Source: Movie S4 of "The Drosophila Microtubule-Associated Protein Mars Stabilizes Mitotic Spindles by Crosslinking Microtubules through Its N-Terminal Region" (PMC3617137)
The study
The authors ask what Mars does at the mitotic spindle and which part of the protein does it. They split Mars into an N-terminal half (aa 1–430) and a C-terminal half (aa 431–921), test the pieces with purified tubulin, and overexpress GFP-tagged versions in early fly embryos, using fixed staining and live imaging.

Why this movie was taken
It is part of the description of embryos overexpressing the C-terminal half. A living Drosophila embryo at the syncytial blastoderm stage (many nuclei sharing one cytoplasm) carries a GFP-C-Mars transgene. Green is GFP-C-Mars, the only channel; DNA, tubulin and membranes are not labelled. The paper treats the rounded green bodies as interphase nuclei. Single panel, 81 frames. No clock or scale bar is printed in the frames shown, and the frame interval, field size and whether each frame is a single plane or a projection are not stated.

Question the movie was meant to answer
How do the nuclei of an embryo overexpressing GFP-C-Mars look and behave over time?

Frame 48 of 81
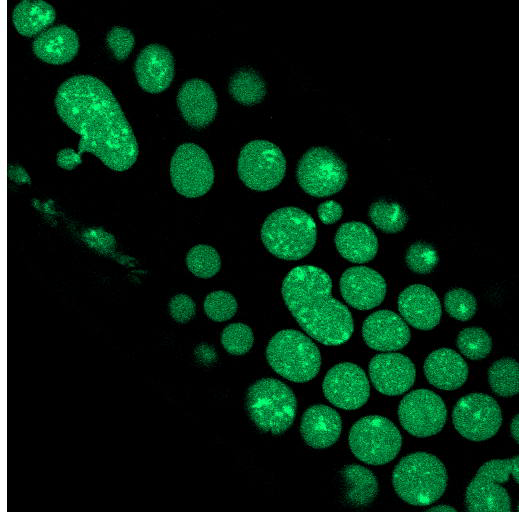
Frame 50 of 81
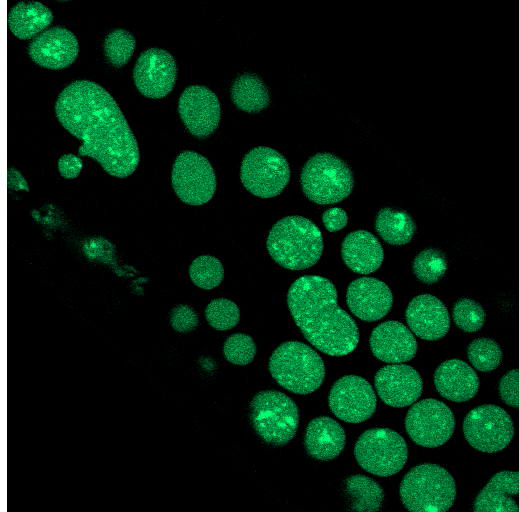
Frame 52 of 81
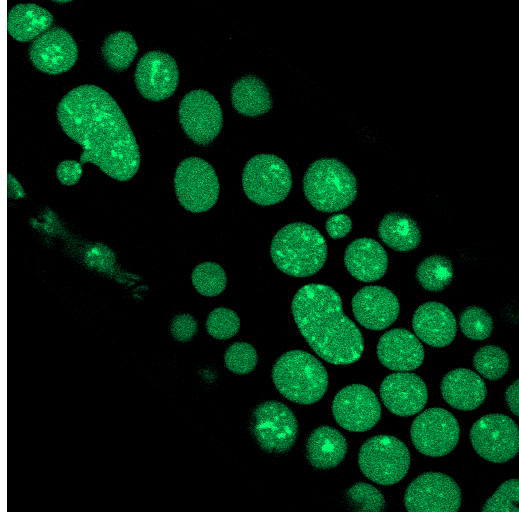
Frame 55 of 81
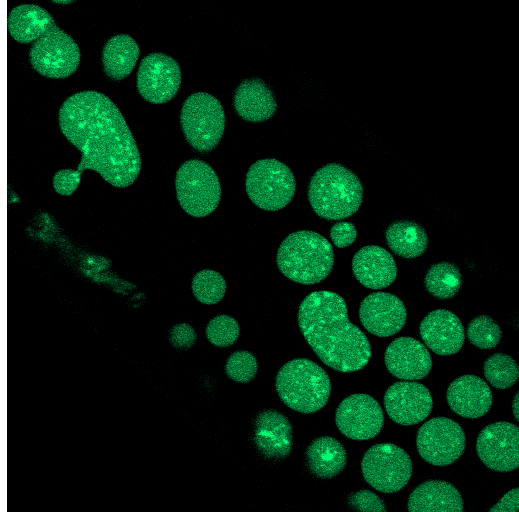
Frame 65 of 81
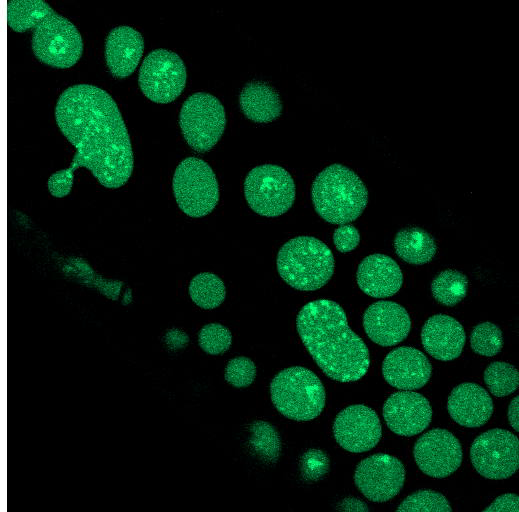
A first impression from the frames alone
Two nuclei lose their dividing line and become continuous while staying interphase-like. Frames: the two profiles are separated by a flattened dark line through about 52. GFP-C-Mars then crosses one side of the contact (about 55) and fills the neck by about 58. Both profiles stay nearly the same size and the fragment stays nuclear, with no spindle. Known: unwanted nuclear joining in fly embryos is usually a mitotic accident, with chromosomes meeting or failing to separate. Inference: two envelopes may be merging in interphase, perhaps because nothing holds the nuclei apart. Rival: an old link below the plane comes into section, since the plane was deepening until shortly before. The pair also lies at the field edge and is partly cropped late.

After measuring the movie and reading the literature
Two fly nuclei seem to join during interphase
In one fly embryo overproducing half of the Mars protein, a pair of touching nuclei appears to become one within about 40-50 seconds, but the focus was probably still shifting there, so the movie cannot tell a fresh merger from an older hidden link coming into view.

The test that would settle this, an envelope-marked z-stack or bleaching of one nucleus, cannot be run on this movie. What is seen is a change in one optical view; when the nuclei joined, and why, is untested.

The first reader noticed that two nuclei at the upper left lose the dark line between them. That is correct in this one pair. They are separate from frame 1 to 52; signal across the contact rises from 0.55 of the nuclear level at frame 52 to 1.01 at 58, opening about 26 pixels. No spindle forms, and drift and brightness are smooth.

The first reader thought the focus had settled shortly before. Near the pair it probably had not: all four tracked nuclei within 200 pixels still grew in section between frames 52/53 and 57/58, by 6 to 23%, and then stopped, at the same time as the neck stopped widening. The neck also appeared broad and dim before it was bright. In one other chain of lobes, a link is visible in frames 1 to 10, lost in 11 to 30 and back from 31, so a change of focus can hide and reveal a link, although that chain is dimmer and is an imperfect model.

Several results go the other way. Across the field only 5 of 23 tracked nuclei grew by more than 5%, while 12 stayed level and 6 shrank, so the shift was a local tilt rather than a uniform descent. The lower nucleus of the pair widened by only about 3%. Neck width after frame 57 follows none of four neighbours, and one nucleus shrank back while the neck stayed open. Equal brightness beforehand removes another way to date the event. A real interphase fusion is therefore nearly as likely (about 40%) as an existing link entering the plane (about 50%).

The paper already makes the fusion claim: its text says two nuclei touch and fuse, and Fig 4H marks the centre pair, while this pair sits unmarked in the same panels. The centre pair joins at frames 33 to 44 and then becomes rounder. Fig 4A shows that flattened neighbours can be separated by only a thin tubulin line. None of three other movies shows joining, but only one uses this construct and it holds few nuclei. The nearest independent study, of another genotype in 3D, saw mitotic fusion only and never interphase fusion.

Verdict: a real visible change, of a kind the source reports. What is left is a second example whose timing cannot be fixed.

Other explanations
1) Real fusion of this pair in interphase during the movie, about 40%. FOR: most of the contact opens in 40-50 s while the lower lobe's own section changes little; the centre pair does the same and then becomes more convex, solidity 0.909 at frame 34 to 0.967 at 81. AGAINST: the four nearest nuclei were still growing in section; the target neck shows no clear later relaxation; the centre pair also opened during a focus change. A pore forming below and growing up would look the same. 2) Two intact nuclei overlapping in depth or with an unresolved gap, about 8%. FOR: no envelope marker; in fixed nuclei of the same line flattened neighbours are separated only by a thin tubulin line (Fig 4A). AGAINST: full brightness and a smooth joint outline. 3) Splice, drift or display artefact, about 2%. AGAINST: smooth drift, steady brightness.

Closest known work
PMC3617137 (source, opened): same movie, same kind of event, same conclusion; differs only in which pair is marked. PMC5374399 (opened): maternal-haploid fly embryos in 3D; nuclei merge by chromosome collision in mitosis, and the authors 'never observed fusions of interphase nuclei'. Same outcome (joined nuclei), different stage and genotype, and true 3D data. PMC13197460 (opened, keyword passages only): heat-induced division failure; no nuclear fusion in the passages returned. Left as new: one unmarked second example, and a focus caveat on dating it.

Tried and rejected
My first version used three neighbours to say the plane was descending; counting all 23 usable tracks showed only 5 growing, so the claim is narrowed to the 4 nearest nuclei. Equalisation of lobe brightness could not date the event. Neck width against neighbour area after frame 57 gave nothing significant. Neighbour 192, 217 px away, falls back from 1397 to 1256 px by 61/62, near its 52/53 value of 1264, while the neck stays open; this speaks against a pure focus effect, unless the tilt differs there. No earlier frame matches the depth: the pair's sections were smaller in earlier frames. A third pair gains only a dim link at about frames 71-81 and was not counted. The chain and centre-pair measures use hand-placed seeds; at the lowest threshold (30) the chain still reads as joined in a few of frames 11-30.

